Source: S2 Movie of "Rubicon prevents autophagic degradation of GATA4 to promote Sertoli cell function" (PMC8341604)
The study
The authors use knockout mice to ask what Rubicon, a negative regulator of autophagy, does in the testis, in spermatogenesis and in male fertility.

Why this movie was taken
It is part of the sperm motility tests on systemic Rubicon knockout males; S1 Movie is the wild-type counterpart. Spermatozoa were collected from the cauda epididymis, suspended in TYH medium and filmed after 120 min of incubation. The methods give the males' age for the motility assays as 18 months and say motility was measured with a CEROS II sperm analysis system; it is not stated whether this movie was recorded on that system. Single panel, greyscale, spermatozoa bright on a dark background; no fluorescent marker is mentioned. The file has 77 frames (about 72 distinct), 768 x 576 pixels. No clock or scale bar is visible in the frames supplied, and frame interval, duration and scale are not given.

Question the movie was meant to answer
How do spermatozoa from Rubicon knockout males move after 120 min in medium: how many move, how fast, and along what kind of path?

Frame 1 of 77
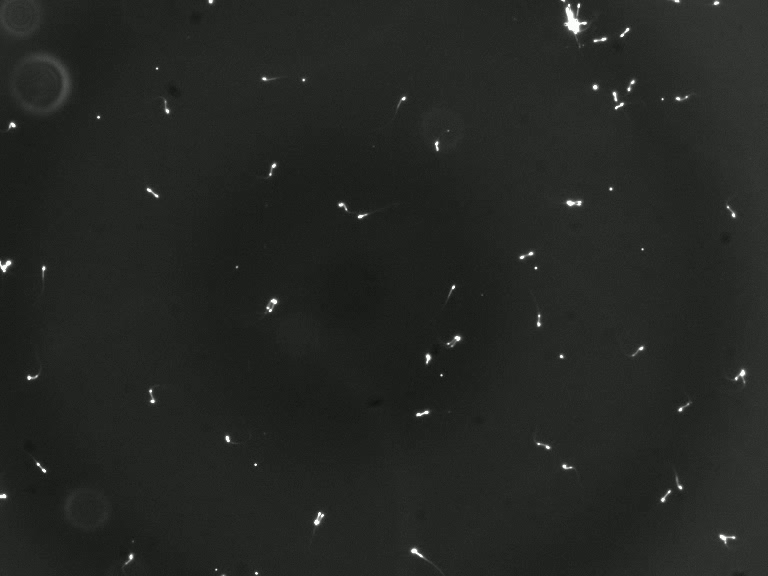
The cells are mature mouse spermatozoa from the cauda epididymis. Each has a compact head, a midpiece packed with mitochondria and a long principal piece; dynein motors slide the axonemal microtubules against each other to bend the flagellum, using ATP from glycolysis and respiration. In other work, TYH's bicarbonate, calcium and albumin support capacitation, and by 120 min many normal sperm can show the deep, asymmetric beating of hyperactivation. Mature sperm make essentially no new protein, so any defect from losing Rubicon would probably have arisen earlier, in germ cells, Sertoli cells or the epididymis. The movie tests whether these knockout sperm still swim, and how.

At this moment some forty sperm lie scattered, mostly singly, with a few pairs joined head to head and one larger clump, probably agglutinated. Some trail a faint, gently curved flagellum. Many instead look like dumbbells: the head, a short bright midpiece, then a second bright spot from which a thin tail sometimes continues, often at an angle. That spot could be a retained cytoplasmic droplet or a sharp bend near the midpiece–principal piece junction; at this resolution I can't separate them. One frame cannot show motility, so these positions are the baseline.

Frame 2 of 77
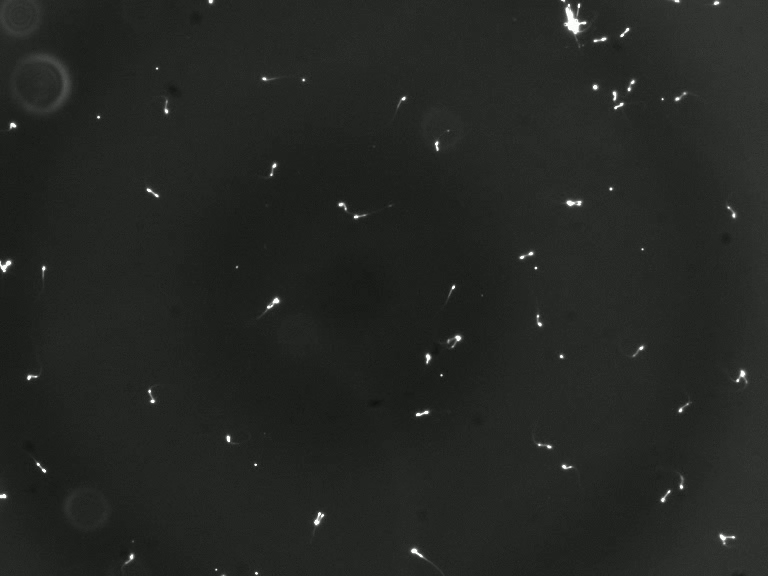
Some of these knockout sperm have working axonemes: between neighbouring frames their flagella change shape, so dynein is bending live tails. Only one single sperm, near the centre, clearly advances. It moves about a quarter of its head-plus-midpiece length, head first toward a neighbour that stays put, with its tail trailing behind, as expected for forward thrust.

Others beat with little or no travel. In one head-joined pair the two midpieces close together, the tails line up behind, and the heads edge forward slightly; in another the midpieces splay apart. One step can't show whether joined partners help or hinder each other; in other work, head-joined mouse sperm sometimes progressed faster than single cells (PMC4354980). A few single sperm flex the midpiece or swing around the head, which could mean that the head is stuck to the glass or that the beat is lopsided.

Many of the dumbbell-shaped cells hardly change, but one short interval can't separate immotile from slow. Where midpieces swing, the second bright spot stays at their far end, which slightly favours a fixed structure or persistent bend over a travelling wave.

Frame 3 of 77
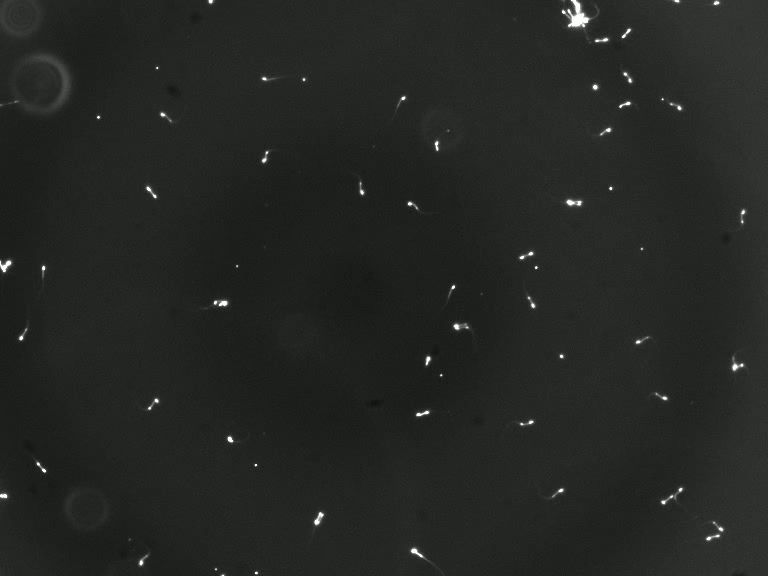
About half of these knockout sperm are motile: nearly all of the beating cells are now in a new place, a new heading or both, while small particles and a fixed group of sperm have not moved. Flow would have carried everything, so the movers got where they are by flagellar thrust.

This is not one stroke, though. So many cells change at once, by so much, that the recording most likely breaks here. Some displacements also run the wrong way for a swimming sperm: the central single sperm and the advancing joined pair both lie about three head-plus-midpiece lengths off, on the tail side of where they had been. These shifts and the near-reversals of heading therefore can't be read as a speed, as fast tumbling or as a turn made in one step.

In several turned cells the second bright spot is still at the far end of the midpiece, again favouring a fixed structure or persistent bend.

Other sperm, including several with gently curved tails and several dumbbells, hold position and shape across the break, as immotile cells would. Tails in the large clump have a different arrangement, so at least some of its cells beat.

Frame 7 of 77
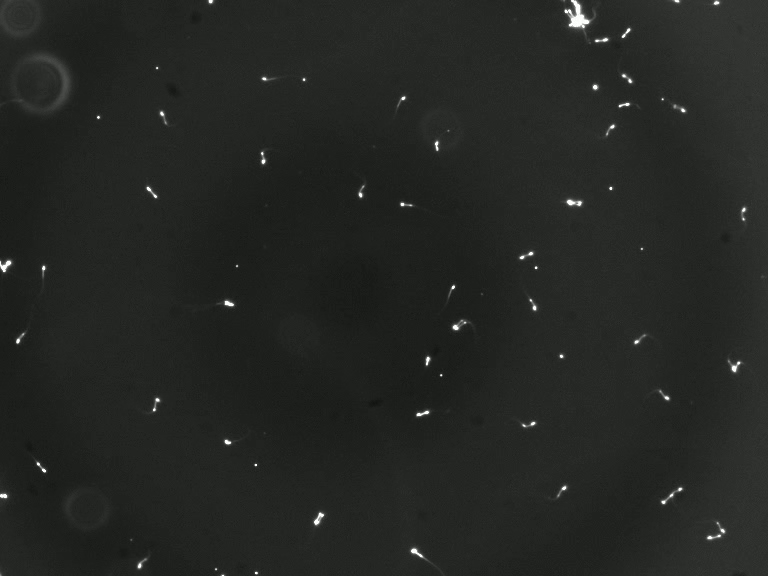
Over these four frames two kinds of movement separate among the motile knockout sperm: a few travel, and others turn on the spot. One central sperm straightens its bent midpiece as its head advances by roughly half a head-plus-midpiece length. A head-joined pair creeps forward about a third of a length, trailing its tails.

Others spend their bending on rotation. A second pair turns about 30° with its heads almost fixed, an upper-left single sperm turns a similar amount the opposite way while its tail keeps one curved shape, and the other central single sperm starts to swing its midpiece by about 25° while its head moves less than a fifth of a length. Turning without travel fits a beat biased to one side, with the head either lightly stuck or circling very tightly. In other work, mouse sperm loosely attached at the head rotated around the attachment point in just this way, which the authors called spinning (PMC4354980).

Several straight-tailed and dumbbell cells still hold their shape, strengthening the case that they are immotile. Aliasing of a faster beat remains possible.

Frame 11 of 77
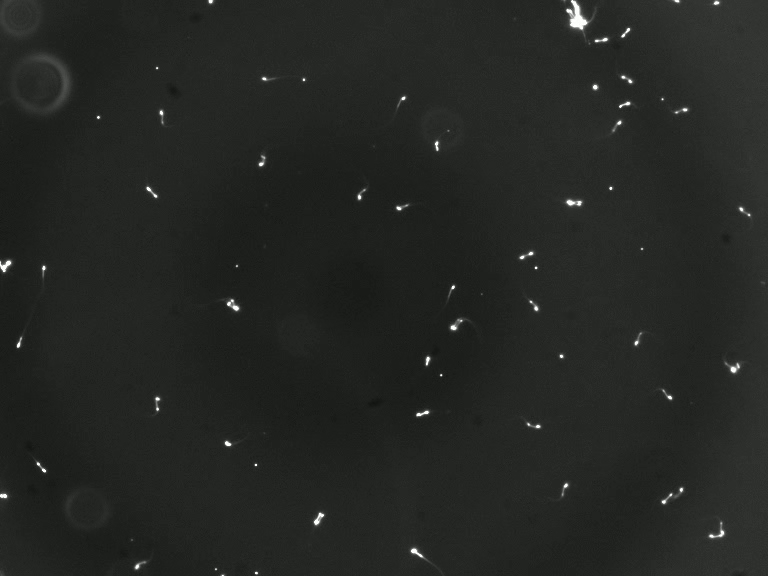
Thrust and turning continue side by side in these knockout sperm. The clearest beat is in the single central sperm whose tail starts almost straight. Its midpiece bends while its head shifts slightly sideways, then begins to straighten as the head edges forward, consistent with dynein activity alternating between the two sides of the axoneme. It gains about a third of a head-plus-midpiece length, close to the most that any single sperm manages here.

One head-joined pair gains about half a length with its midpieces together, then splays them. Another splays and draws together again while it keeps turning almost on the spot, so joined partners are not always in phase.

Several single sperm near the margin turn by roughly 25–60° in one direction around heads that move less than a fifth of a length. Because the turning keeps its direction, it looks like rotation driven by a lopsided beat, not the two halves of one slow stroke.

In the central sperm a second bright spot sits at the end of the midpiece even when the tail beyond is nearly straight, favouring a fixed structure such as a cytoplasmic droplet over a sharp bend. Many sperm still hold position and shape, supporting immotility.

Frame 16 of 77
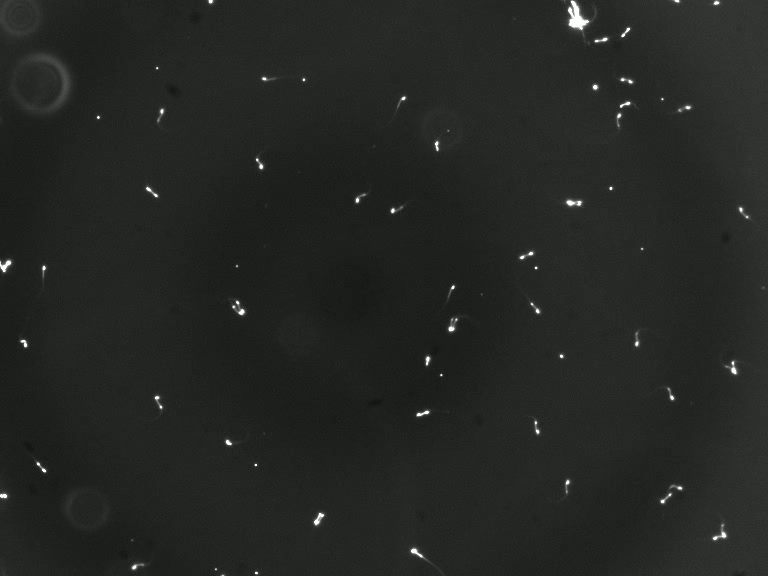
The motile knockout sperm split more clearly into travellers and turners. The best movers, one central single sperm and the head-joined pair to its side, gain a little under half a head-plus-midpiece length, and one cell near the clump about a third. Others rotate around an almost fixed head: the upper-left single sperm turns by nearly 30° more, in the same direction as before, and the lower sperm beyond the centre swings its axis by about 65° while advancing about a third. One-way rotation points to a beat stronger on one side, with attachment of the head as a likely partner; it doesn't by itself mean weak thrust.

The advancing pair opens and closes its midpieces nearly every frame or two. That is close to the sampling limit, so the slower bends cannot be taken as the true beat frequency for every cell. Likewise, a sperm at the margin with a nearly straight tail becomes compact within one frame, by bending or tilting out of focus, and its midpiece re-emerges pointing a new way.

Many dumbbells and straight-tailed cells remain unchanged, further supporting immotility.

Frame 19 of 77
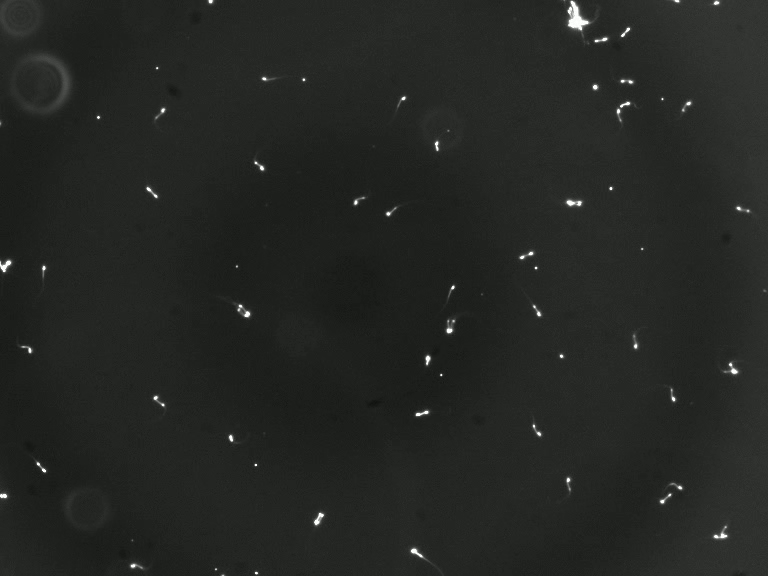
The motile knockout sperm are still turning bends into short steps, and the margin cell that had become compact moves most. Its flagellum reopens over two frames, then bends sharply close behind the head as the head gains a little over half a head-plus-midpiece length. Its compact shape was therefore a reversible beat phase or a roll out of focus, not a fixed coil.

The head-joined pair nearby advances a bit over a third of a length. Its midpieces close together and then part slightly, while the tails stretch out behind, so the partners can share thrust. A central single sperm advances about as far as its midpiece straightens.

Elsewhere, several sperm keep rotating in their established directions, by roughly 25–35° around heads that move a quarter of a length or less. A steady direction again fits a one-sided beat with a lightly held head. Several dumbbells and straight-tailed cells remain fixed in place and shape, so their dynein is probably not driving any effective bending. The sample still looks split between beating and immotile cells, though without the wild-type movie I can't assign that to Rubicon loss.

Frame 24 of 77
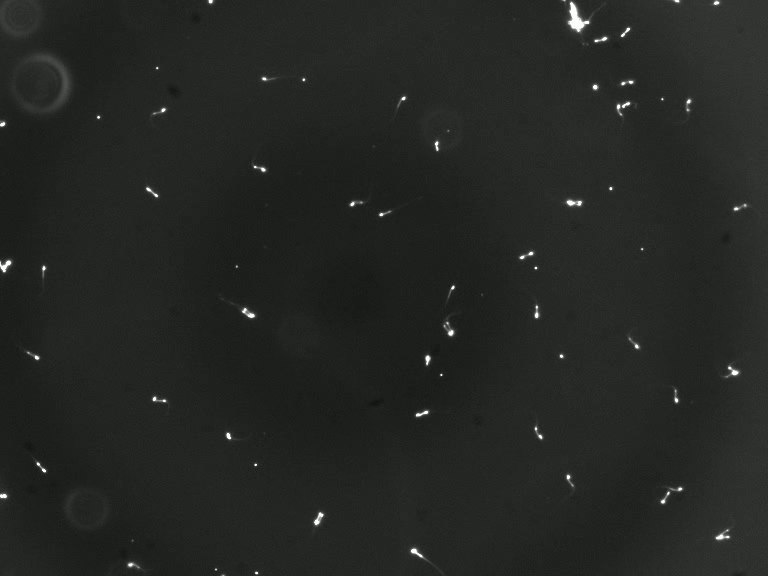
The margin cell, now the fastest single sperm, alternates its bending as it swims. From its sharp bend it straightens, bends near the far end of the midpiece, swings the midpiece round, then straightens again at almost its earlier angle about four frames later. Over that return its head gains roughly 0.6 of a head-plus-midpiece length, so dynein activity is probably alternating rhythmically across the axoneme. A faster beat sampled once per frame could look the same.

The central single sperm gains nearly half a length as its tail straightens, while the head-joined pair slows to about a quarter length even with its midpieces held close together. Close alignment alone therefore doesn't ensure thrust.

Most other active cells go round instead of forward: the second central pair and several margin singles each turn by 30–40° around heads that move less than a fifth of a length, all in the direction they were already turning. Continued one-way turning is what a persistently lopsided flagellum would give, whether its head is attached or merely circling tightly. Several dumbbells and straight-tailed cells remain unchanged, extending the evidence for immotility.

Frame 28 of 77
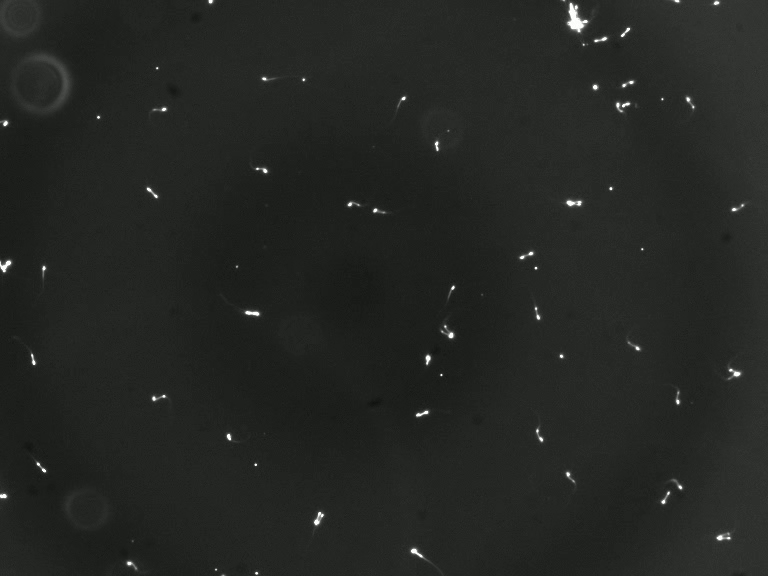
Bends in these knockout sperm start near the head and travel down the flagellum, the order expected when dynein-driven sliding propagates along a working axoneme. The central single sperm shows this best. Its midpiece swings to the opposite side within one frame, while the principal piece still points the old way; the visible tail then follows and straightens along a new line as the head gains about half a head-plus-midpiece length. This weakens the idea of a rigid midpiece–principal piece bend in this cell.

The head-joined pair gains about 0.3 of a length and turns by about 25°, its midpieces merging into a single rod with the tails curved behind. They may have closed together, or the pair may have rolled so that one hides the other.

The margin cell gains about a third of a length while its axis swings by nearly 50°. Other beaters mainly keep rotating: one near the clump turns another 40° and a left-side sperm about 25°, both around heads that hardly move. Several dumbbells and straight-tailed cells remain unchanged, so the split between beating and apparently immotile sperm persists.

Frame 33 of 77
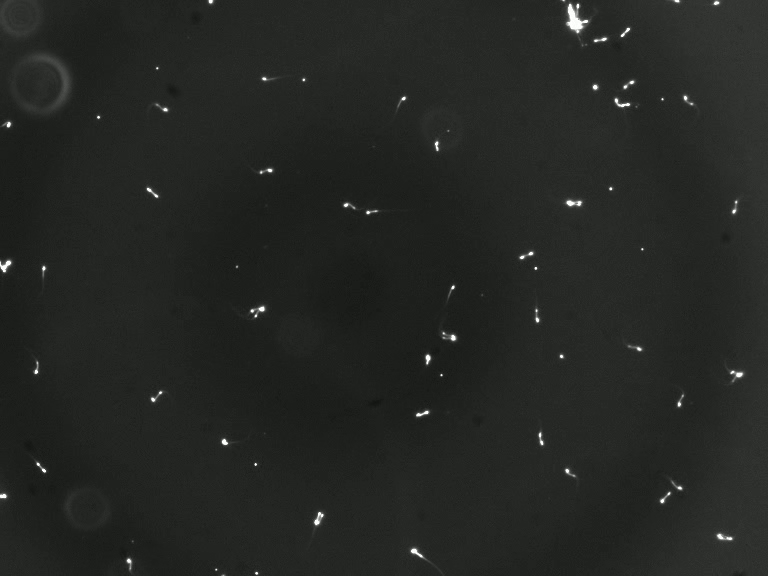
Partners in the joined pair part again while they travel. The midpieces merged at frame 28 separate by the next frame, close, then splay widely, and the heads gain about half a head-plus-midpiece length while turning by nearly 30° onto a new heading. The pair doesn't advance more with one posture than another as far as I can tell, because the recording repeats some pictures here and skips others, so a pause or larger step between frames is not evidence of changing thrust. The reopening confirms that the rod was two overlapping or closely aligned midpieces.

The left-margin cell gains most, about 0.6 of a length. The central single sperm gains just under half while its midpiece changes side and its tail straightens, again using both bend directions. Its neighbour creeps about a quarter while staying hooked, so a lopsided waveform doesn't abolish thrust.

The turners carry on: one at the margin goes round by about 50° and two others by 30–45° with little head travel, each in its earlier direction. Several dumbbells and straight-tailed cells remain unchanged, still probably immotile.

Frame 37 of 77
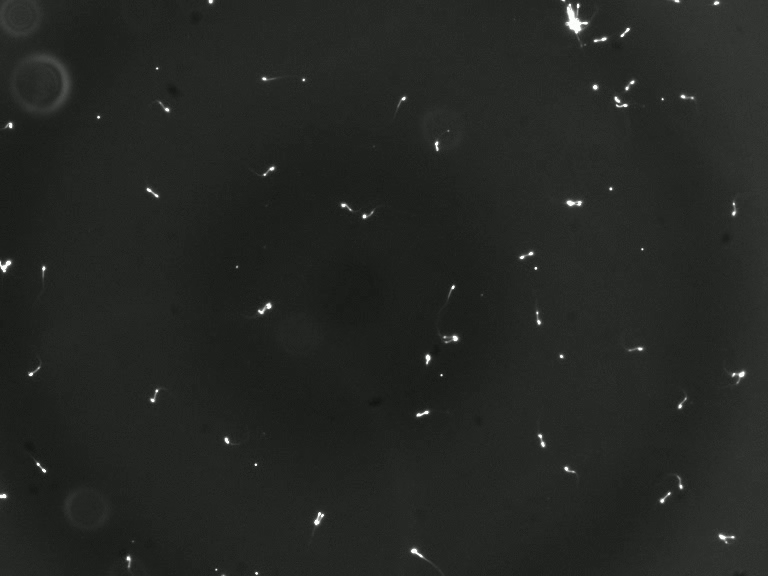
The travelling knockout sperm keep going forward while the rotating ones keep going round. The advancing joined pair gains nearly half a head-plus-midpiece length as its splayed midpieces close, its course bending further toward the side it was already turning to. Repeated pictures in this stretch mean that the few frames hold only a couple of real steps, so I can't say at which moment the pair pushed hardest.

The central single sperm goes from a nearly straight flagellum to a bent one: its midpiece swings while its head moves about a third of a length, partly sideways, as expected when a new bend starts near the head. The left-margin cell gains a similar distance while its axis swings by about 40°.

One sperm near the clump turns by about 40° and two on the left by 25–30°, with little head travel. Sliding clearly reaches their tails, so these axonemes work; what is missing is the alternation that would turn bending into a straight course.

Several dumbbells and straight-tailed cells again keep their place and shape, so they remain probably immotile.

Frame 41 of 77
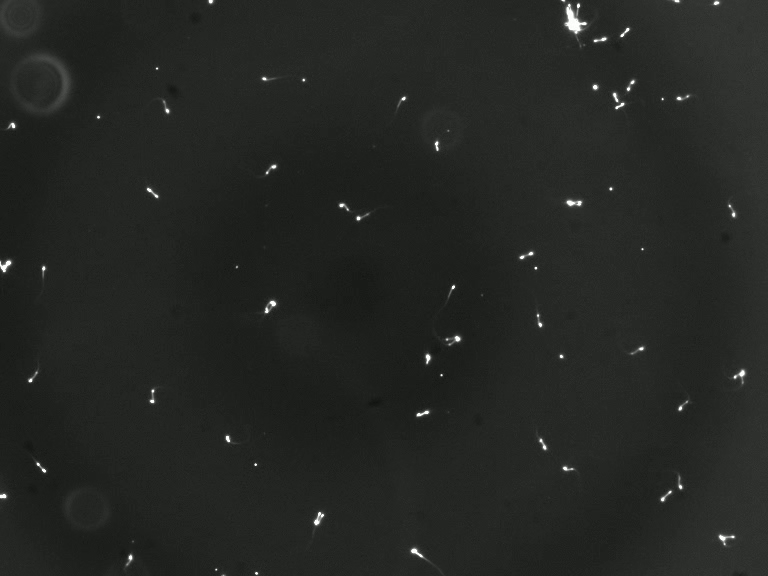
Dynein is driving repeated bending in the central single sperm. Its tail straightens within one frame, its midpiece then swings to a steeper angle with the tail kinked beyond it, and two frames later the flagellum is nearly straight again. The head gains roughly 40% of a head-plus-midpiece length. This apparent cycle of about three frames may be an aliased faster beat.

The advancing pair closes, splays, then draws its midpieces into a narrow loop, gaining about a third of a length, so it makes headway through every posture.

The left-margin cell gains about 40% of a length as its hooked tail straightens, and a cell below the clump about a quarter. Others turn by about 20–35° with little head travel, among them the upper-left sperm, which has been rotating the same way since early in the run with its tail held in much the same curve. That sperm is now pointing nearly opposite to where it started, having gone only about half a length. Several dumbbells and straight-tailed cells remain unchanged, so beating and apparently immotile sperm still coexist.

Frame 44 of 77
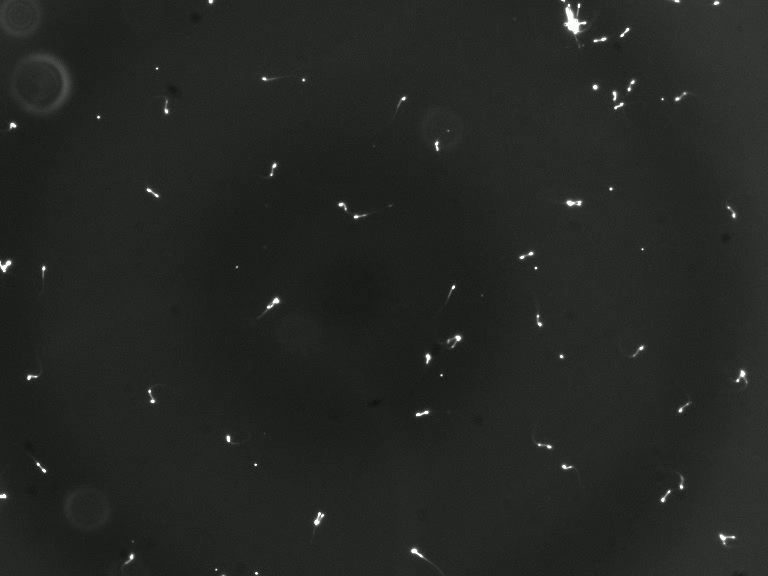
The motile knockout sperm still redirect themselves more than they travel. A lower single sperm below the central group shows this best. Its midpiece swings through roughly 50°, most of it in the first frame step and then more slowly, while its head gains about 0.3 of a head-plus-midpiece length. Its faint principal piece still trails along the old line, again fitting bends that start near the head and travel tailward.

A margin cell similarly swings its midpiece nearly level while its tail still points the old way and its head advances little.

The advancing pair gains about a quarter length as its looped midpieces close into a rod with the tails behind. The neighbouring central pair draws together and splays while it goes on turning. The central single sperm gains still less. Several dumbbells and straight-tailed cells remain unchanged, consistent with immotility.

The last two frames match the first two of the movie, sperm for sperm and bend for bend. Independent cells could not all return to the same pose together, so this is the same moment shown twice: the file opened at the end of the run it has just played.

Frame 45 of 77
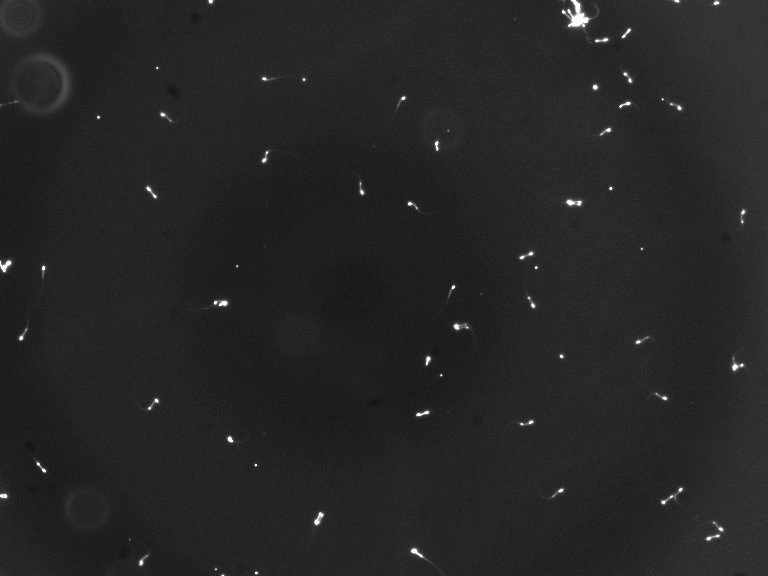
The motile knockout sperm have not leapt to new positions; the recording has gone back to the start of its run. Every sperm, including the bends in its tail, is where it was at frame 3, so this step runs backward in time, as the one at frame 3 also did. The apparent reversals of heading and long jumps are therefore what one pass of swimming looks like when undone.

Read forward, from frame 3 to frame 44, that pass shows where small thrusts lead. The central single sperm and the advancing joined pair each end about three head-plus-midpiece lengths from their start, moving head first along wavy courses, and the left-margin cell covers about two and a half. About ten other sperm and pairs turn through more than 100°, some beyond 200°, yet finish within one length of where they began. That is rotation or very tight circling, probably from a lopsided beat.

Some fifteen sperm, both dumbbells and straight-tailed cells, stay put throughout, most with no detectable movement of their visible tails. A stuck but living sperm would still beat, so most of these are probably immotile.

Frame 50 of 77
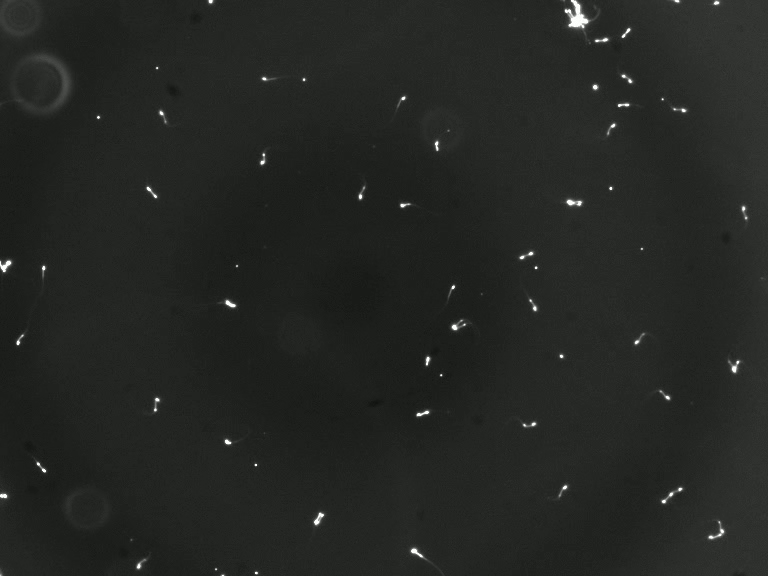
These frames replay the beats first seen in frames 3 to 8, so they add no independent evidence, but they let the first strokes be checked. The two central single sperm behave differently. In one, a bent midpiece straightens in line with its tail, then swings to the other side while the faint principal piece keeps its old line. Its head gains just under half a head-plus-midpiece length, and again the bend appears near the head first. The other turns about 30° in one direction across the whole interval, its hooked midpiece leading it round while its head travels little more than a quarter of a length. So one cell alternates its bends and goes forward, and the other bends mainly to one side and turns.

The advancing joined pair moves about a third of a length head first as its midpieces merge, then begins to turn. The other central pair swings and splays its midpieces while rotating around nearly fixed heads.

Several dumbbells and straight-tailed cells remain unchanged, still consistent with immotility.

